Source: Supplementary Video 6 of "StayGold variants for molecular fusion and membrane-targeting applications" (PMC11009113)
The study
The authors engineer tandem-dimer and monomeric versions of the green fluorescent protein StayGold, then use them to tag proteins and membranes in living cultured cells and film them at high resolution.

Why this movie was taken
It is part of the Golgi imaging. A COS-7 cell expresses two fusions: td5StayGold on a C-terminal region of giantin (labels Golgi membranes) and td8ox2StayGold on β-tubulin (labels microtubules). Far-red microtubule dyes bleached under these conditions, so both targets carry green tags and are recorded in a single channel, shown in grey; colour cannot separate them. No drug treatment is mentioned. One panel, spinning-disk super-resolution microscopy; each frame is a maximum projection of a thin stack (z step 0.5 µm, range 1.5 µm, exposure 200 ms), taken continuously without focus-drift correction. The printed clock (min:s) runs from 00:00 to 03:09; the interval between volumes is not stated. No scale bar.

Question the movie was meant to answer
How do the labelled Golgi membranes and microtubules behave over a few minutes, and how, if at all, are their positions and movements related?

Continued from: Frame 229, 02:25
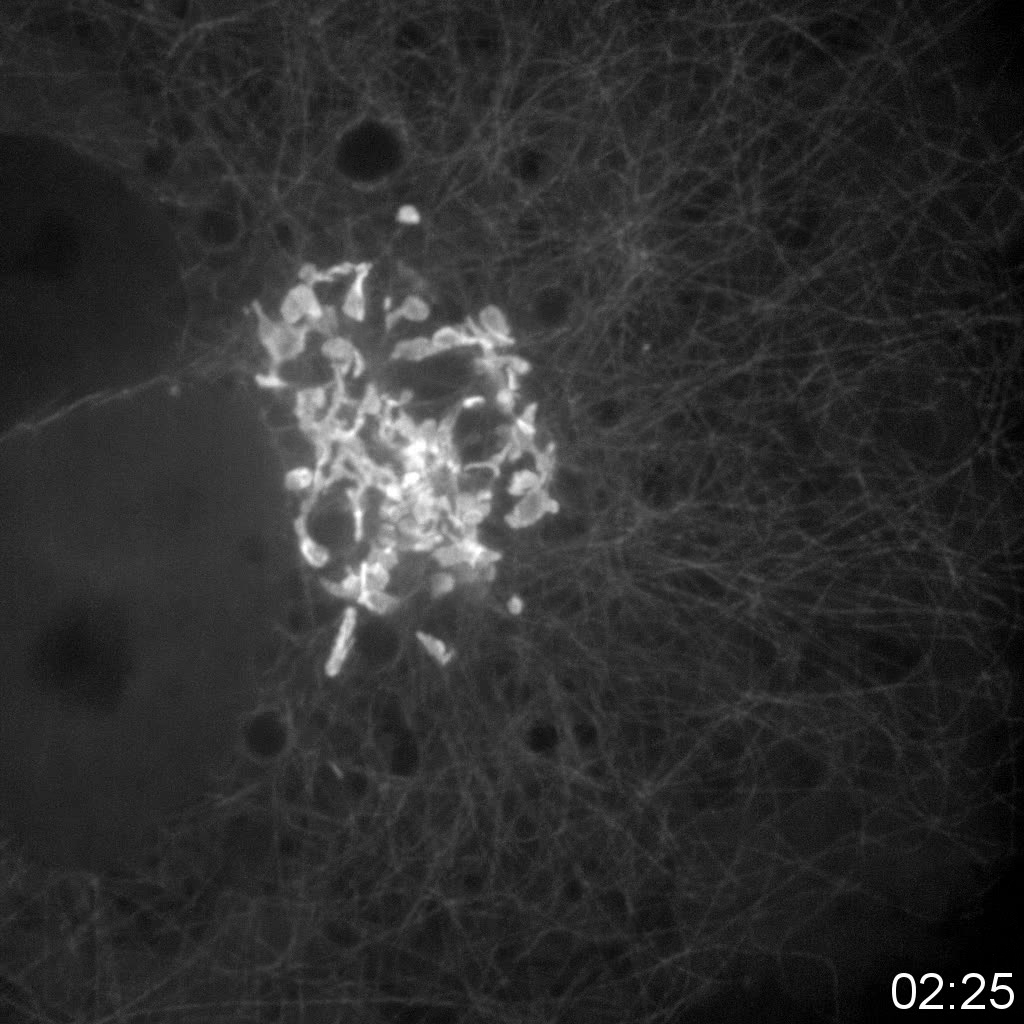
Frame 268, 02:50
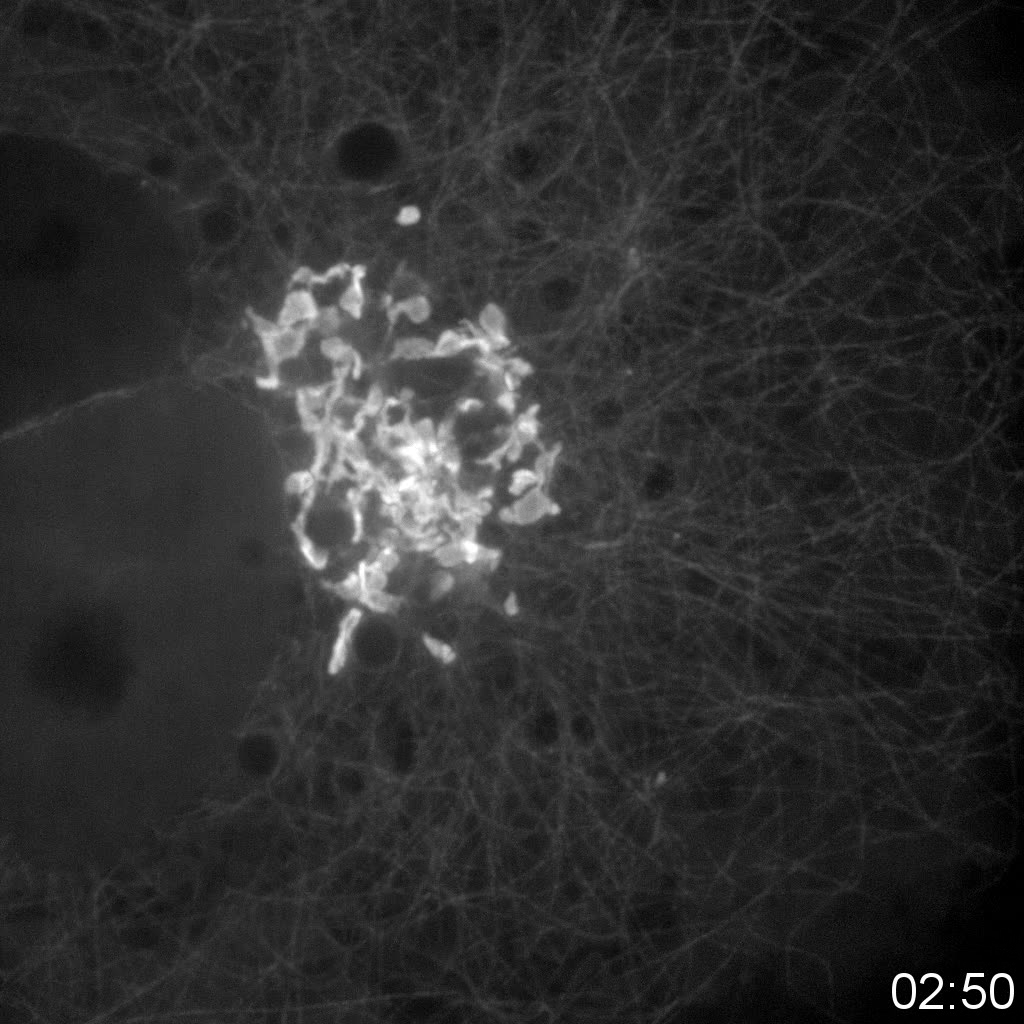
Golgi-type carriers can cross long stretches of cytoplasm, and reverse, while the Golgi stays put. A punctum that had been waiting below the Golgi by the nuclear border stretches and leaves at 02:25, and can be followed almost stack by stack as it runs away from the nucleus, covering more than a Golgi width by 02:42. It slows where several microtubules converge, then turns. Between 02:44 and 02:48 it moves back along a visible microtubule bundle that links this convergence to a second one, and stops there by 02:50. The fast outward course suggests a kinesin, and the return on a resolved track suggests that other motors took over or that it met a filament of opposite polarity. From other work, vesicles carrying only purified dynein and a kinesin show such runs, pauses and reversals without added regulators (PMC10662051). Crossings where filaments meet would also give it a choice of tracks.

Inside the Golgi, the thin bridge from the outer ribbon no longer reaches the central mass by 02:50, so it was either a brief connection or an overlap. The outer arm lengthens slightly.

The carrier beside the nuclear-seam strand drifts slightly back and blurs after 02:33, sharpening only briefly at 02:40, while the strand remains. The main ribbons still hold.

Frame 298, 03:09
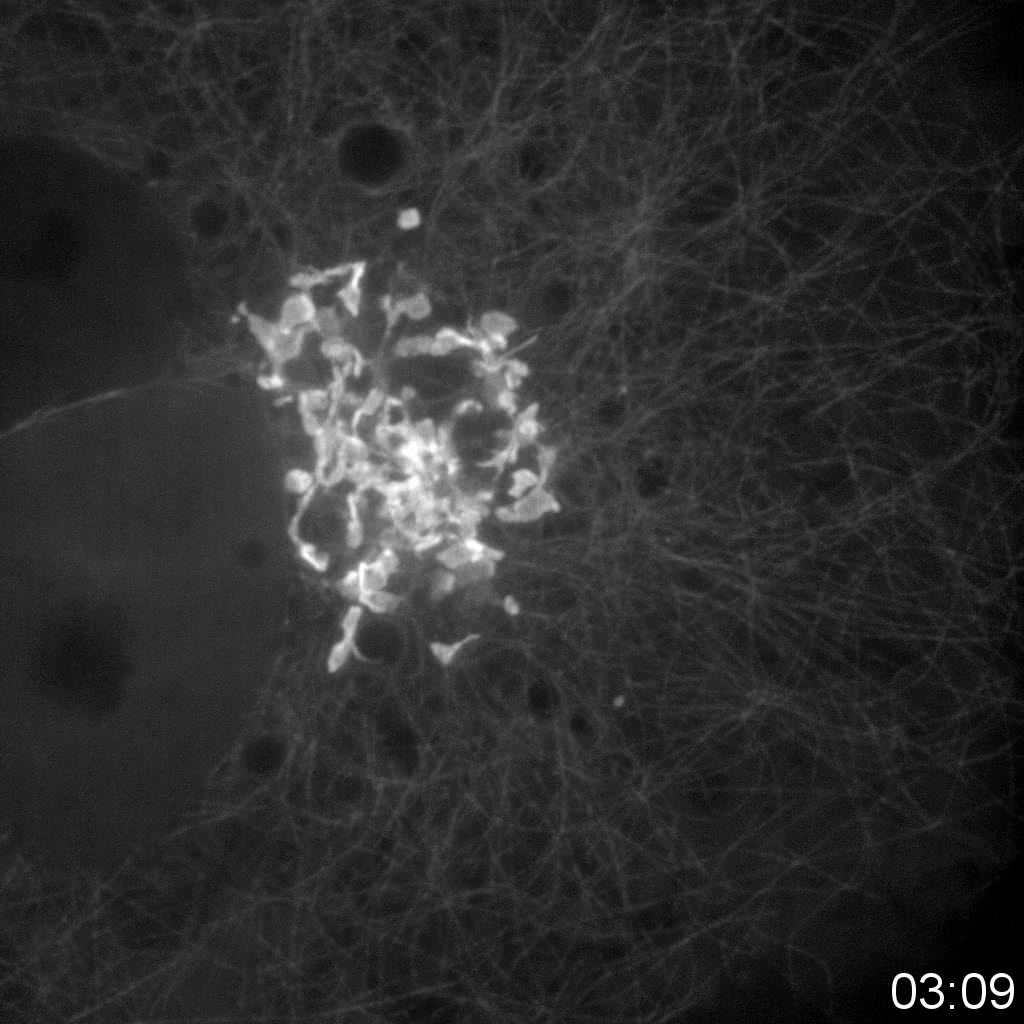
The Golgi's detached pieces also send out motile tubules, so a visibly continuous ribbon is not required. The lower piece is compact until 03:01, has an arm by 03:03 that becomes a long, straight tubule away from the nucleus by 03:05, then shortens to a brief arm by 03:07–03:09. That fits motor pulling followed by recoil under membrane tension, though loss of the tip by scission is possible. The upper outer ribbon also extends a straight tubule from about 02:52 that persists to the end, so some tips stay anchored. A thin side process grows from the elongated piece beside the nucleus from 02:52 and curves around the dark round organelle.

The distant carrier waits at the second microtubule convergence until 02:52, then runs toward the Golgi through 02:54–02:55, slows by 02:59, moves outward again to 03:03–03:05 and drifts. Repeated reversals like these fit kinesin and dynein sharing one carrier, or changes between filaments of opposite polarity.

The main ribbons hold as the microtubules rearrange. Across the movie, small membranes travel and tubules probe the array; movement along an identified track was clearest on the nuclear-seam strand and on the bundle joining two microtubule convergences. The movie does not identify the motors.

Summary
In this interphase COS-7 cell, the Golgi behaves as a held scaffold with restless margins inside a changing microtubule array. The main ribbons and openings beside the nuclei stay recognisable from 00:00 to 03:09, while thin tubules extend and shorten within seconds and most microtubules rearrange around them. From other work, dynein and kinesins move Golgi membranes along microtubules; here, motor pulling against membrane tension is a likely but untested explanation.

A tubule at the nucleus-facing edge breaks by about 00:06. By 00:40 a Golgi-marked carrier has moved toward the Golgi along the strand in the seam between two nuclear domains. It is lost by 00:53; one, possibly the same, is there from 00:59, parks, blurs in and out of focus, runs to the Golgi end at 01:56–02:00 and falls back by 02:04. Around 01:56–02:00 the outer ribbon sends out a tubule, and a curved piece appears to detach; it is gone by 02:11, when a streak appears just beyond. From 02:25 another carrier runs outward more than a Golgi width by 02:42, turns, returns along a visible bundle by 02:48, and runs toward the Golgi by 02:55 before turning again. At 03:05 a detached piece has shot out a tubule that is shorter by 03:07–03:09.

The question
The movie answers this partly. It clearly shows that the Golgi's overall layout outlasts local microtubule rearrangement (compare 00:00, 01:37 and 03:09), and that its edges and small carriers move far more than its main ribbons: over about 20 seconds the Golgi's fine pattern keeps roughly twice the correlation with itself that the microtubule pattern does. Its link to microtubules is clearest in three episodes on resolved tracks: the runs along the seam strand at 00:22–00:40 and 01:56–02:00, and the return along the bundle between two microtubule convergences at 02:44–02:48. Parking on the strand at 01:05–01:22 shows that a track alongside does not guarantee movement, and the reversals at 02:02 and 02:44 show that travel is not one-way. Elsewhere, as with the straight tubule at 03:05, no single filament is resolved. One channel, projection, 1.9 seconds between stacks and focus loss leave contacts, some identities, motors and polarity unsettled, and nothing was perturbed to test dependence.

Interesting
The seam strand keeps its course throughout, although its filaments split and rejoin, while microtubules elsewhere rearrange. It probably lies in a cleft between two nuclei or nuclear lobes, which could shelter it, or it may be a stabilised bundle. I am confident it persists, unsure why. Staining the same cell for acetylated tubulin, with a nuclear-envelope marker and full z-stacks, would test both ideas.

The long-range carrier slows, turns or stops where microtubules converge (02:42 and 02:50–02:52), and a tubule may have stopped at another convergence at 02:13–02:19. Crossings could stall cargo or offer it tracks of opposite polarity. I am fairly sure of the places, but a few events in one cell could be chance. Tracking many carriers with a plus-end marker, such as EB3 in a second colour, would test it.

Several detached Golgi pieces stay near their starting places for three minutes rather than being gathered in. They may be tethered, held by balanced motors, or joined by unseen links. I am fairly sure they linger, not that they are separate. Photobleaching one piece would test continuity; acute dynein or kinesin inhibition would test the force balance.

From 02:52, a thin process from the elongated piece beside the nucleus curves around a dark round organelle. This could be a membrane contact or simple crowding; confidence is low. Lipid-droplet and endolysosome dyes, followed by correlative electron microscopy, would identify the organelle and show any contact.

